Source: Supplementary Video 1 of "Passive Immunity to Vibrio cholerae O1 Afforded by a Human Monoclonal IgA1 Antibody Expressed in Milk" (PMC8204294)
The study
The authors made transgenic mice that secrete ZAC-3, a human dimeric IgA1 antibody against the core/lipid A region of Vibrio cholerae O1 lipopolysaccharide, into their milk. They test what this milk does to the bacteria in culture and in newborn mice.

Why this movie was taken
It is the control half of a liquid motility assay; a companion movie uses milk containing ZAC-3. Mid-log phase wild-type V. cholerae O395 (classical Ogawa) in liquid LB were mixed with a 1:100 dilution of milk from mouse 137, the negative control without the antibody. The treatment is not printed in the frames; it is taken from the file number and the video legend. The view is a single greyscale panel; no fluorescent marker is mentioned for this movie. Two 10 s recordings are joined, labelled 0min and 5min after treatment, each of 100 frames (about 0.1 s per frame), played at 10 frames per second. The minutes between them are not shown, so there is a jump at the join. No scale is given.

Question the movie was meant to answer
How do the bacteria move in control milk just after mixing and 5 minutes later?

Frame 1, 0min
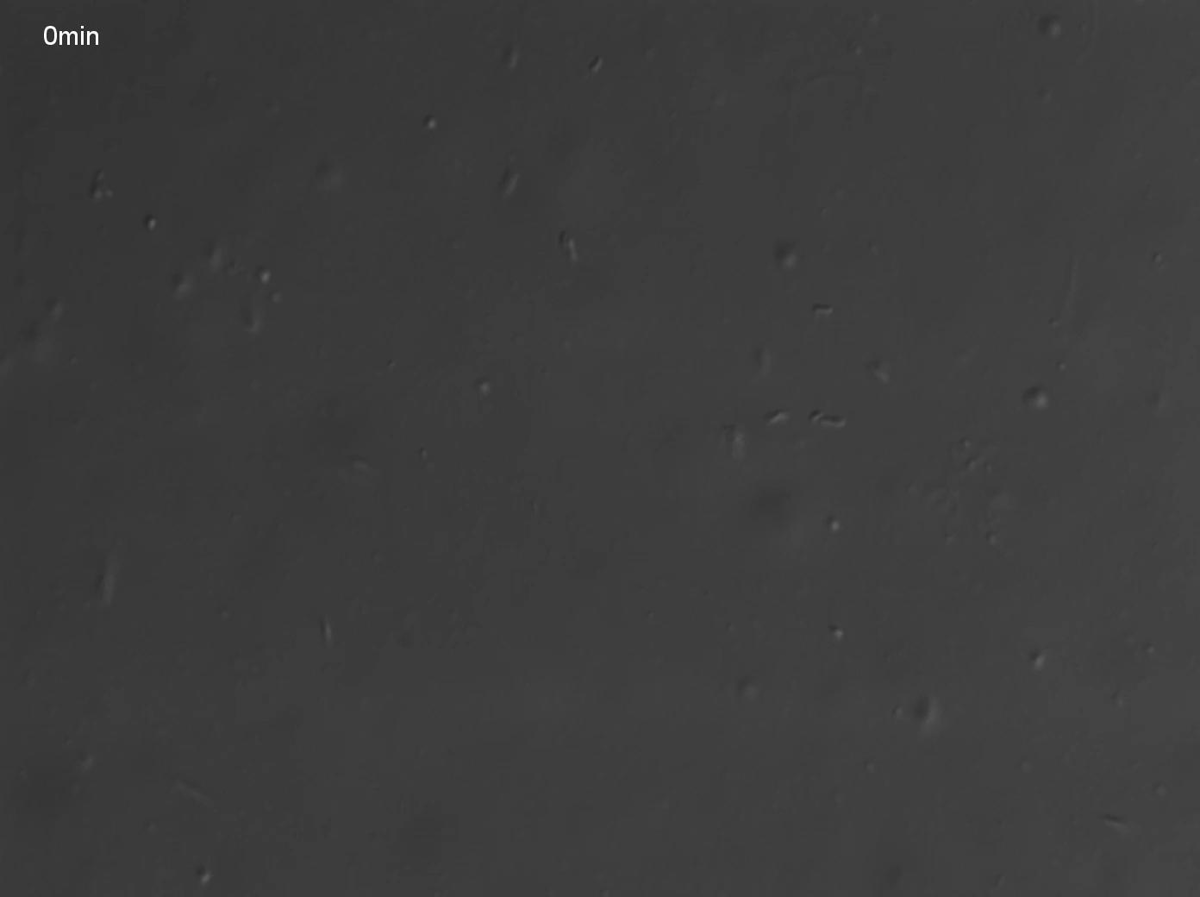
Vibrio cholerae O395 is a curved rod that swims with a single polar flagellum. From other work, a sodium-driven motor turns this flagellum at rates that can push the cell tens of micrometres per second, with reversals and flicks changing its heading. The outer membrane continues over the flagellum as a sheath, so lipopolysaccharide probably covers the propeller as well as the body. That makes it a target: an antibody against core/lipid A, such as ZAC-3, could hinder the flagellum, stress the envelope, or, being dimeric, cross-link neighbouring cells. This control milk lacks ZAC-3, so it tests whether other milk components, such as fat, casein and ordinary mouse antibodies, slow or clump the bacteria by themselves.

Just after mixing, the bacteria are mostly dispersed through the liquid, as short rods at varied orientations and depths with no large aggregates. Two rods lying end to end may be a dividing pair, as expected in mid-log growth, or a chance contact. Several bodies are drawn out into faint streaks, probably because those cells swam during the exposure, while compact, sharper ones may be slow, stuck or seen end-on. Some round specks could be milk fat globules. A single frame cannot establish swimming; displacement over the next frames will.

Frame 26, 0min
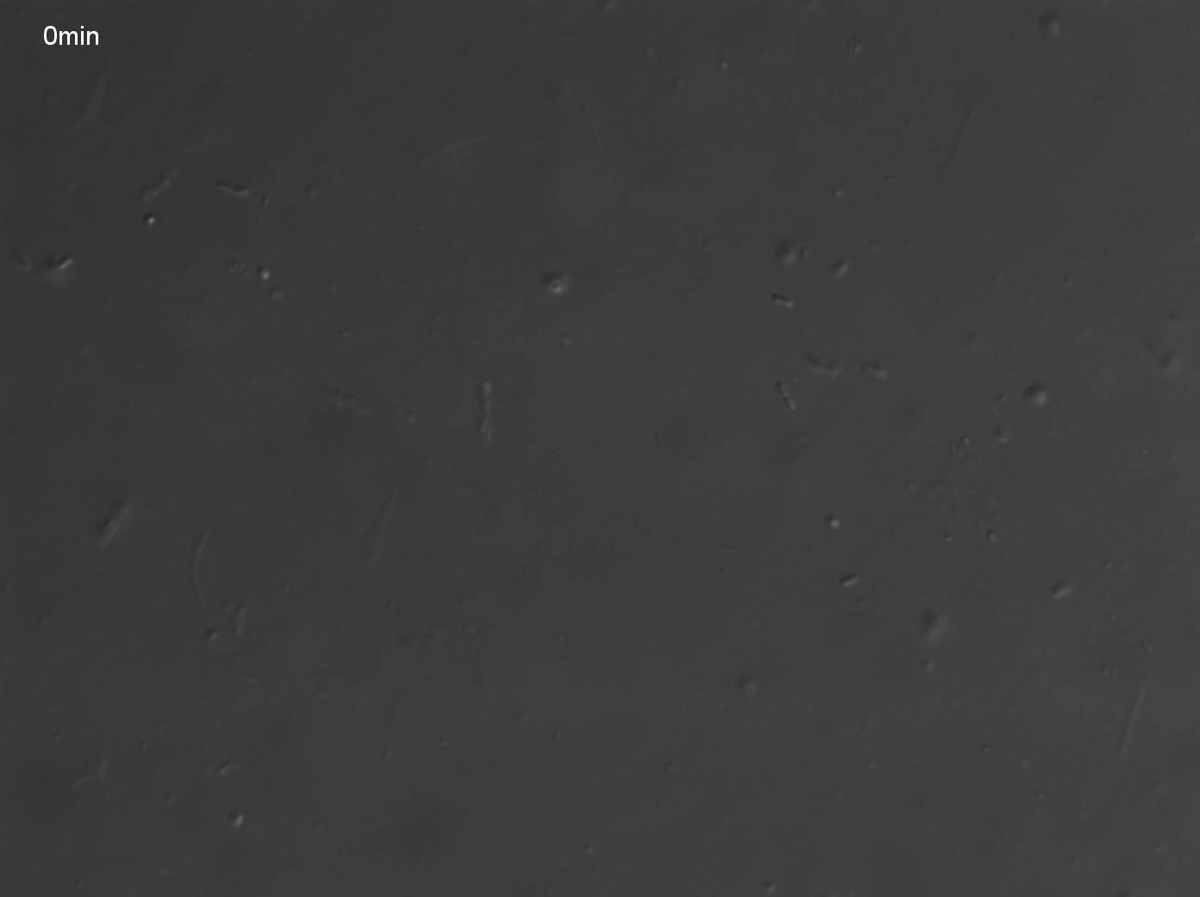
Many of these vibrios are swimming fast, so their flagellar motors are clearly powered just after mixing with control milk. Thin streaks two to four body lengths long appear along varied headings and are gone by the next sampled moment. If each records one exposure of at most 0.1 s, those cells cover very roughly 20 body lengths per second or more. Some tracks curve, probably because a rotating cell body and flagellum are dragged sideways near the glass.

A second set of cells is slow. Several rods and round bodies drift the same way over about 2.5 s, which suggests gentle flow carrying weakly motile or non-motile cells, while other specks stay fixed and may be stuck cells or milk particles. Of the two end-to-end rods, one swings steeply while its longer, bowed neighbour turns only slightly, so they are not rigidly joined; the bowed one could itself be a dividing cell. No clumps form, so these milk components do not visibly agglutinate the cells this early.

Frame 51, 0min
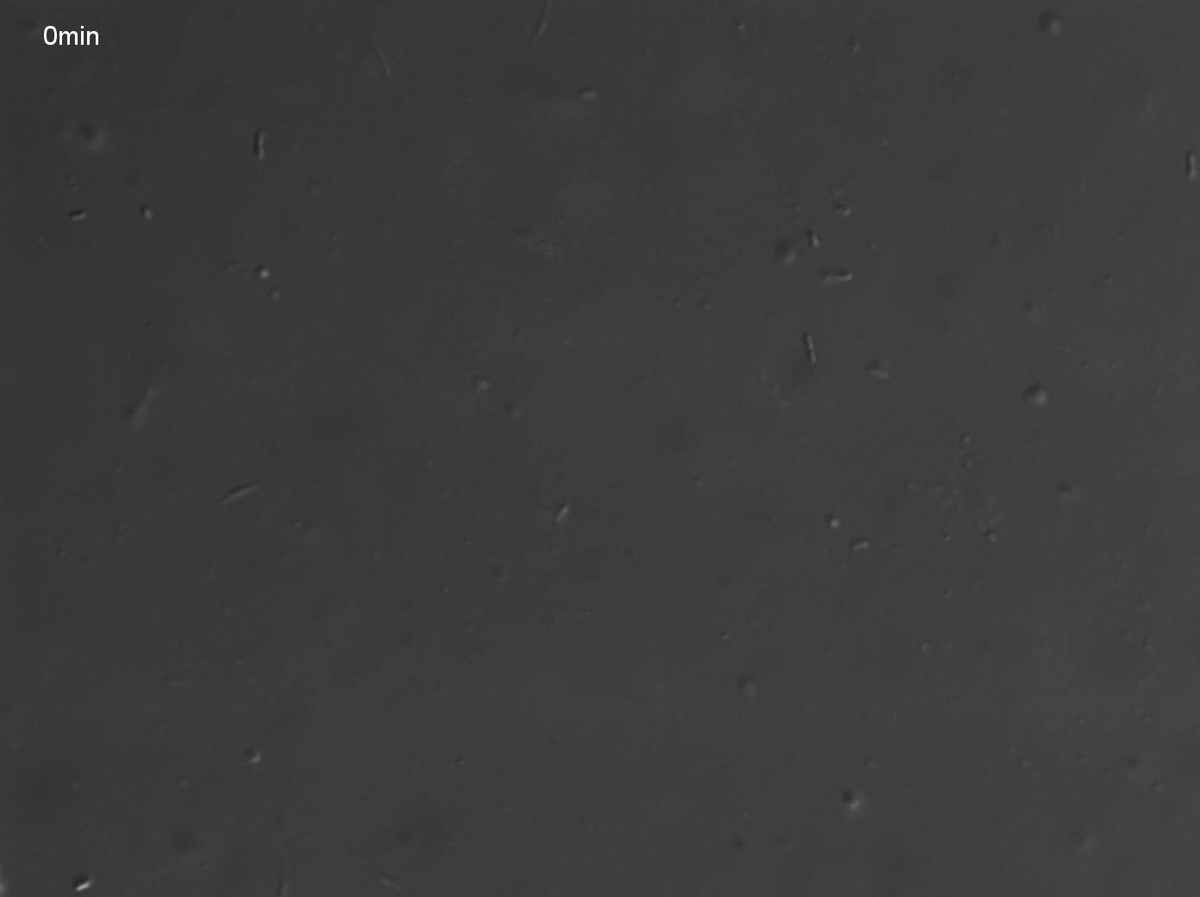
The culture still splits into powered swimmers and passively carried cells, with no sign of motility failing over these 2.5 s. Swimmers keep leaving streaks along unrelated headings, and one draws a tight hooked track. That shows the motors are running, though it cannot distinguish wall-induced circling from a flick.

The slow rods show what the non-swimmers are doing. Several shift the same way by roughly one to four body lengths, consistent with flow that is slower near the glass; weak swimming could add to the differences. Two short rods also turn through many angles, one appearing briefly as a dot as it points along the line of sight, probably from Brownian rotation. One of these passes close beside a fixed, out-of-focus body and moves on, so that encounter produces no lasting adhesion. Another rod reorients while staying in place, perhaps tethered at one end. A longer drifting rod looks notched at mid-length, possibly a dividing cell.

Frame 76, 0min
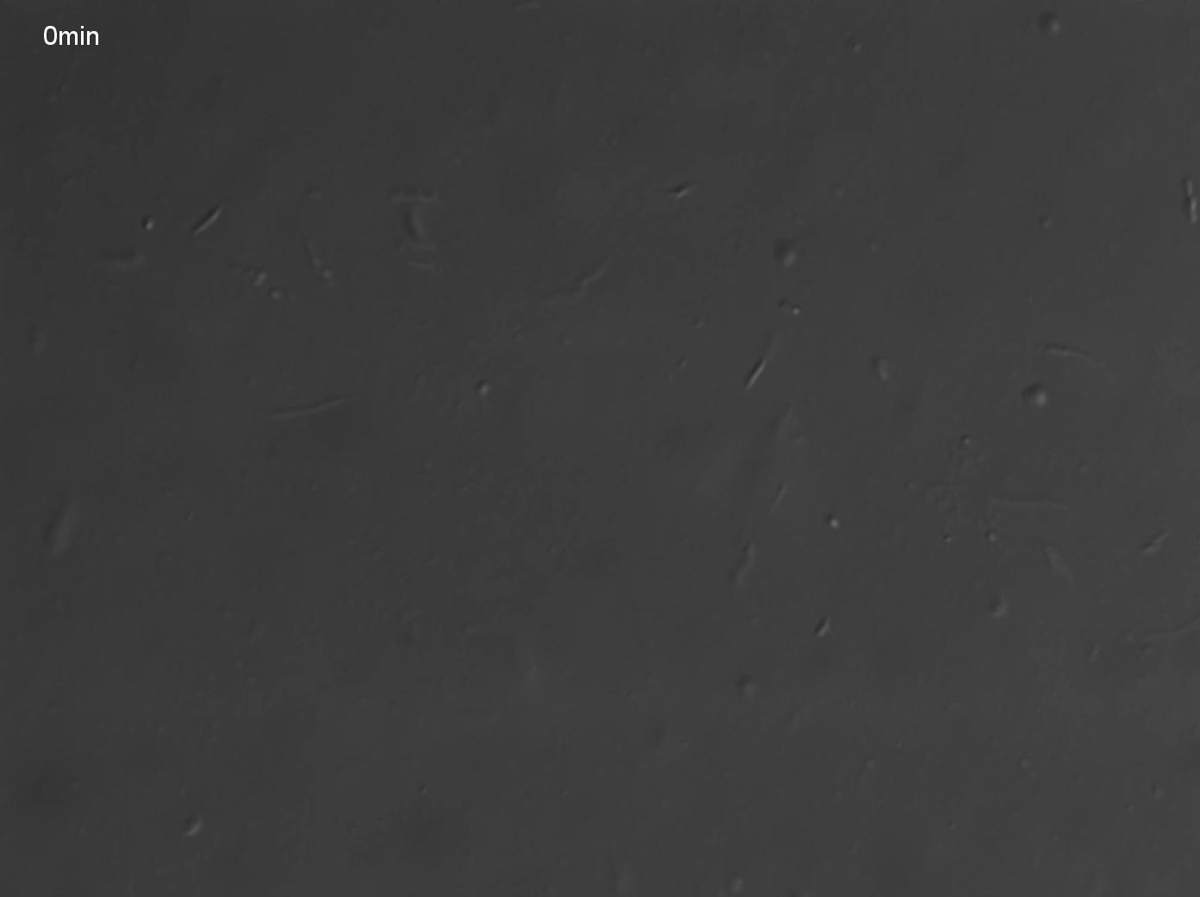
The liquid carrying the cells abruptly changes course late in this interval, so passive transport now dominates much of what looks like motility. For about the first 2 s the slow rods and round bodies keep drifting gently. In the last half second, several are smeared along similar headings, roughly opposite to that drift, and most have left their places. One large round body drifts, streaks backward and is gone. Such a shared, sudden response suggests a fluid surge rather than many motors starting together. Glass-bound bodies hold position, which argues against stage movement.

The surge also tests attachment. The rod tumbling beside a fixed body is swept off, so it was not bound there. The rod that reoriented in place stays, and its free end swings toward the new downstream direction, strengthening the idea that it is tethered at the other end.

Active swimmers persist: curved and differently oriented streaks appear before the surge. Streaks during it cannot all be counted as swimming. No clumps form.

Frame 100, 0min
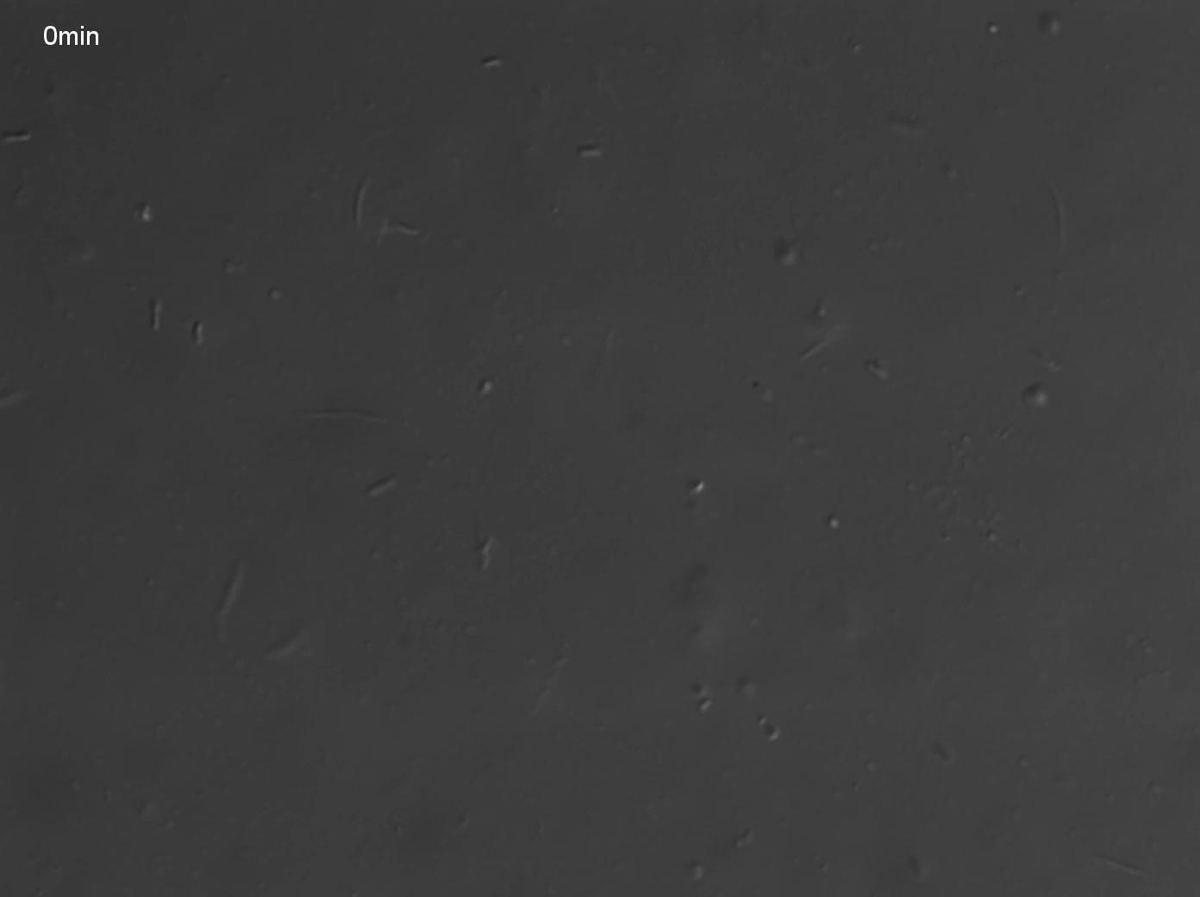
The flow left over from the surge dies away over about 2.4 s, and passive cells slow with it while powered swimmers keep going. At least four slow rods, including two travelling side by side, move the same way, falling from about three rod lengths per second to well under one. Because they decelerate together, this is most likely the liquid relaxing rather than flagellar motors failing. One of the rods still turns through many angles, and another shortens to a bright dot as it tips end-on, probably by Brownian rotation.

With less flow left, the remaining fast streaks are better evidence of swimming: they are straight or curved, point along unrelated headings, and change at each moment. In one spot a rod and a sweeping arc turn about each other through large angles almost continuously, and they hold within two or three rod lengths while passive rods are carried farther. Probably these are two joined cells, or one cell anchored by its flagellum near the glass and swinging within each exposure. Another swimmer curves briefly beside a drifting, out-of-focus body, then disappears from view. Even the side-by-side rods keep a gap. Control milk therefore shows no early immobilization or clumping.

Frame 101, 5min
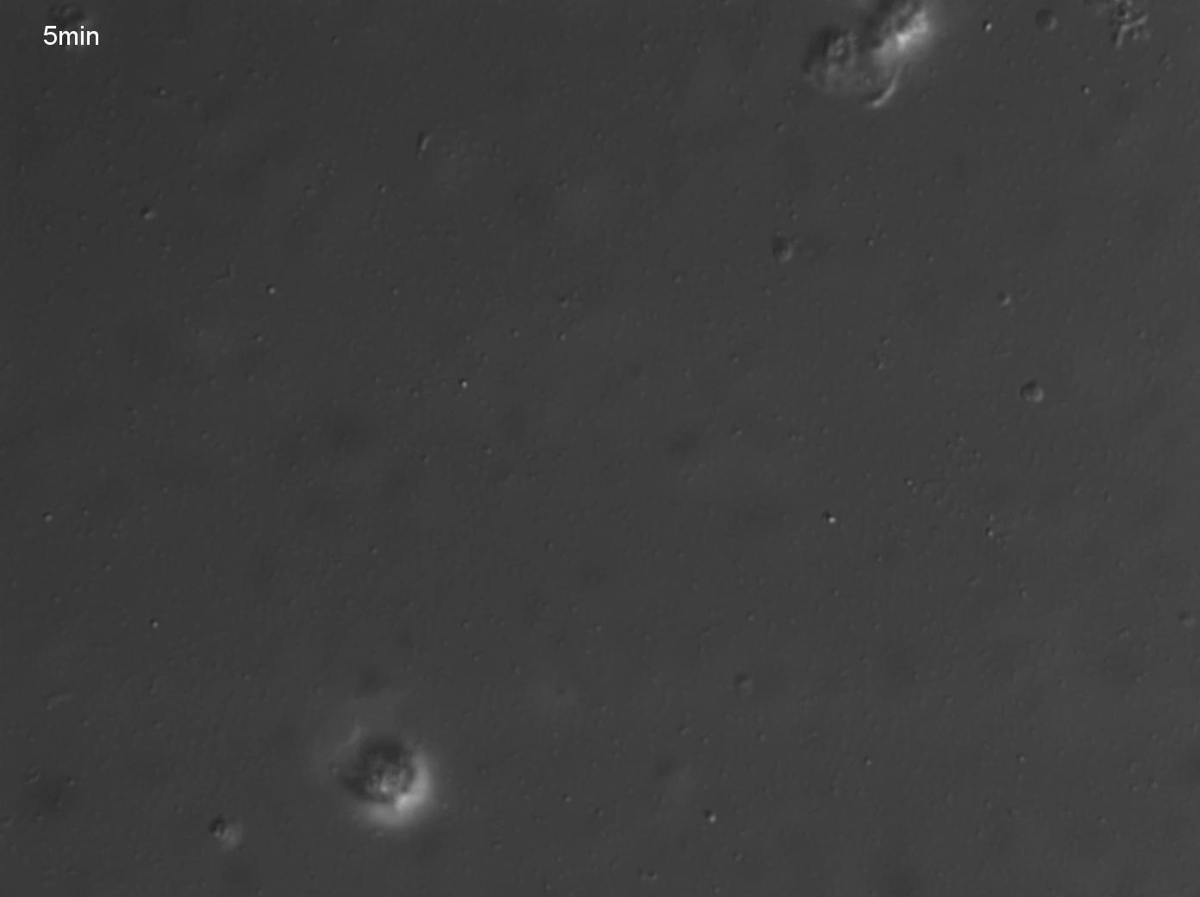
By 5 minutes the suspension looks very different: free vibrios are scarce and two large granular masses, each several cell lengths across, have appeared, with a smaller rough cluster at the edge of the view. They could be agglutinated bacteria, which would also help explain the missing swimmers, but curdled casein and fat or a cell shed into the milk would look similar. A faint elongated shape beside the lower mass may be a vibrio at its rim. Only one or two rod-like bodies and a possible weak streak remain elsewhere, against fine specks that may be milk particles.

The minutes between were not recorded, so neither clump assembly nor loss of motility is shown; a different focal depth or local depletion could contribute. The glass-bound bodies reappear in the same arrangement, all shifted together by a fraction of a cell length, so this is the same patch of the same preparation. Cross-linking antibody would predict clumps, yet this milk is labelled as lacking ZAC-3; if these are bacteria, ordinary mouse antibodies or milk solids would have to hold them.

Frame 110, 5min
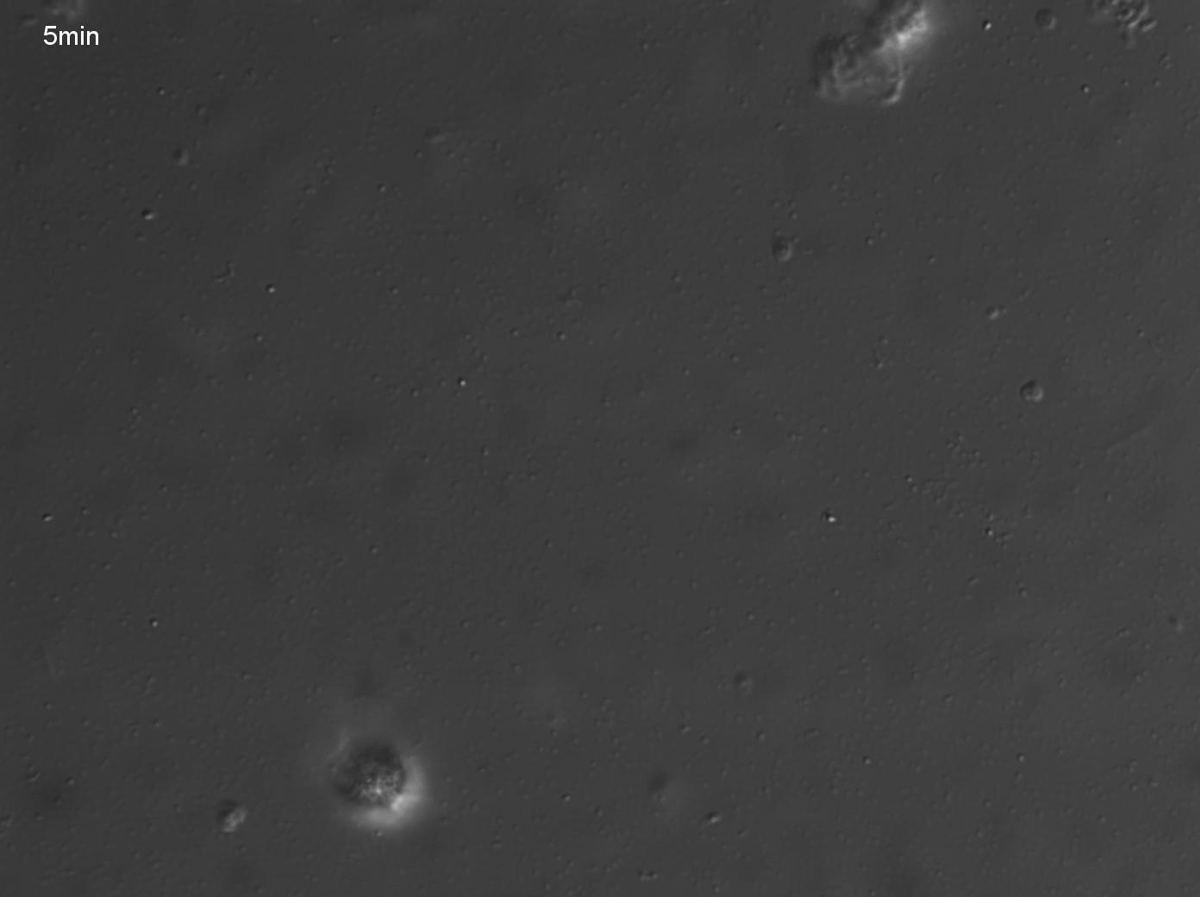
A few vibrios are still swimming freely at 5 minutes, so control milk has not switched every motor off. One cell runs a zigzag with two sharp turns, covering roughly one rod length every 0.1 s; such corners fit the reversals and flicks known from this strain (PMC8478464). A second streaks past the edge cluster without stopping, and a third enters the view as the interval ends. They remain far fewer than just after mixing.

The masses are mobile and deformable but remain held together. The upper mass reshapes its free end, as a curved rim gives way to a rougher, blunter outline, while the lower one creeps about a third of a cell length and its granules rearrange. A small lobed body beside the lower mass tumbles continually, perhaps a few joined cells with turning flagella. Glass-bound specks hold still and these motions disagree in direction, so one uniform flow cannot explain them; local currents and Brownian motion could contribute. Mobile granules inside a milk cell would also look similar.

I see no cell join or leave a mass. Agglutination now seems more likely, but the granules are not resolved as vibrios.

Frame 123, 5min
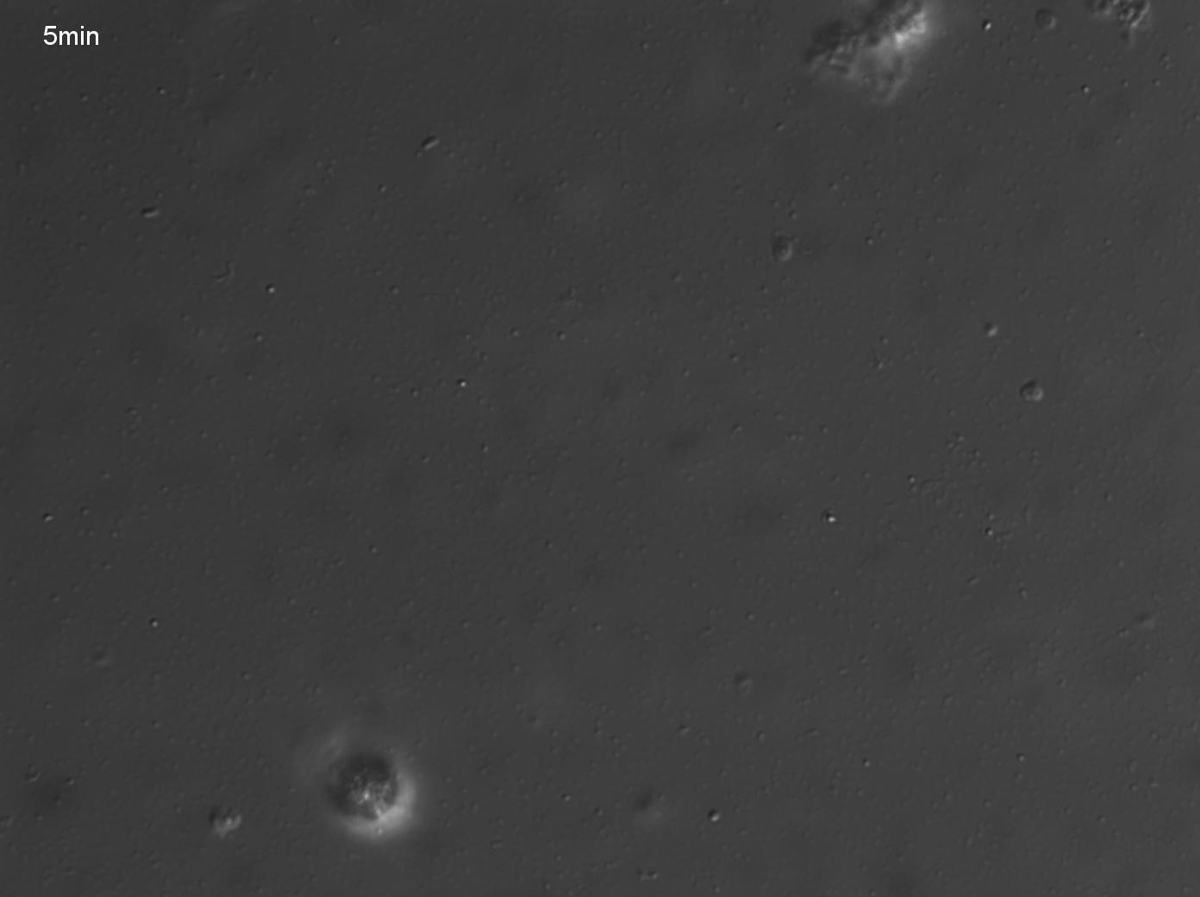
Some vibrios still swim fast while others merely tumble, and the large masses stay intact. One free swimmer crosses about seven rod lengths in 0.3 s on a gently curving path, near 20 lengths per second, the same pace as at 0 min; a second runs right up to a nearly stationary body and is gone again within about 0.3 s, without sticking. The motors of these cells are therefore unimpaired; what has fallen is the number of free swimmers. The stationary body itself lengthens from a compact dot to a rod almost in place, probably tipping flat by Brownian rotation. Another rod comes into focus and becomes distinct.

The lower mass creeps about half a cell length as its granules shift, and the lobed body beside it and a nearby blurred rod move in roughly the same direction. Shared slow flow is therefore a better explanation for much of the creep than propulsion. The upper mass still loosens from a curved rim into a ragged edge without shedding a visible cell. Flagella pushing inside it, a soft curd flexing or tumbling through focus could each do this; agglutination remains plausible but unproven.

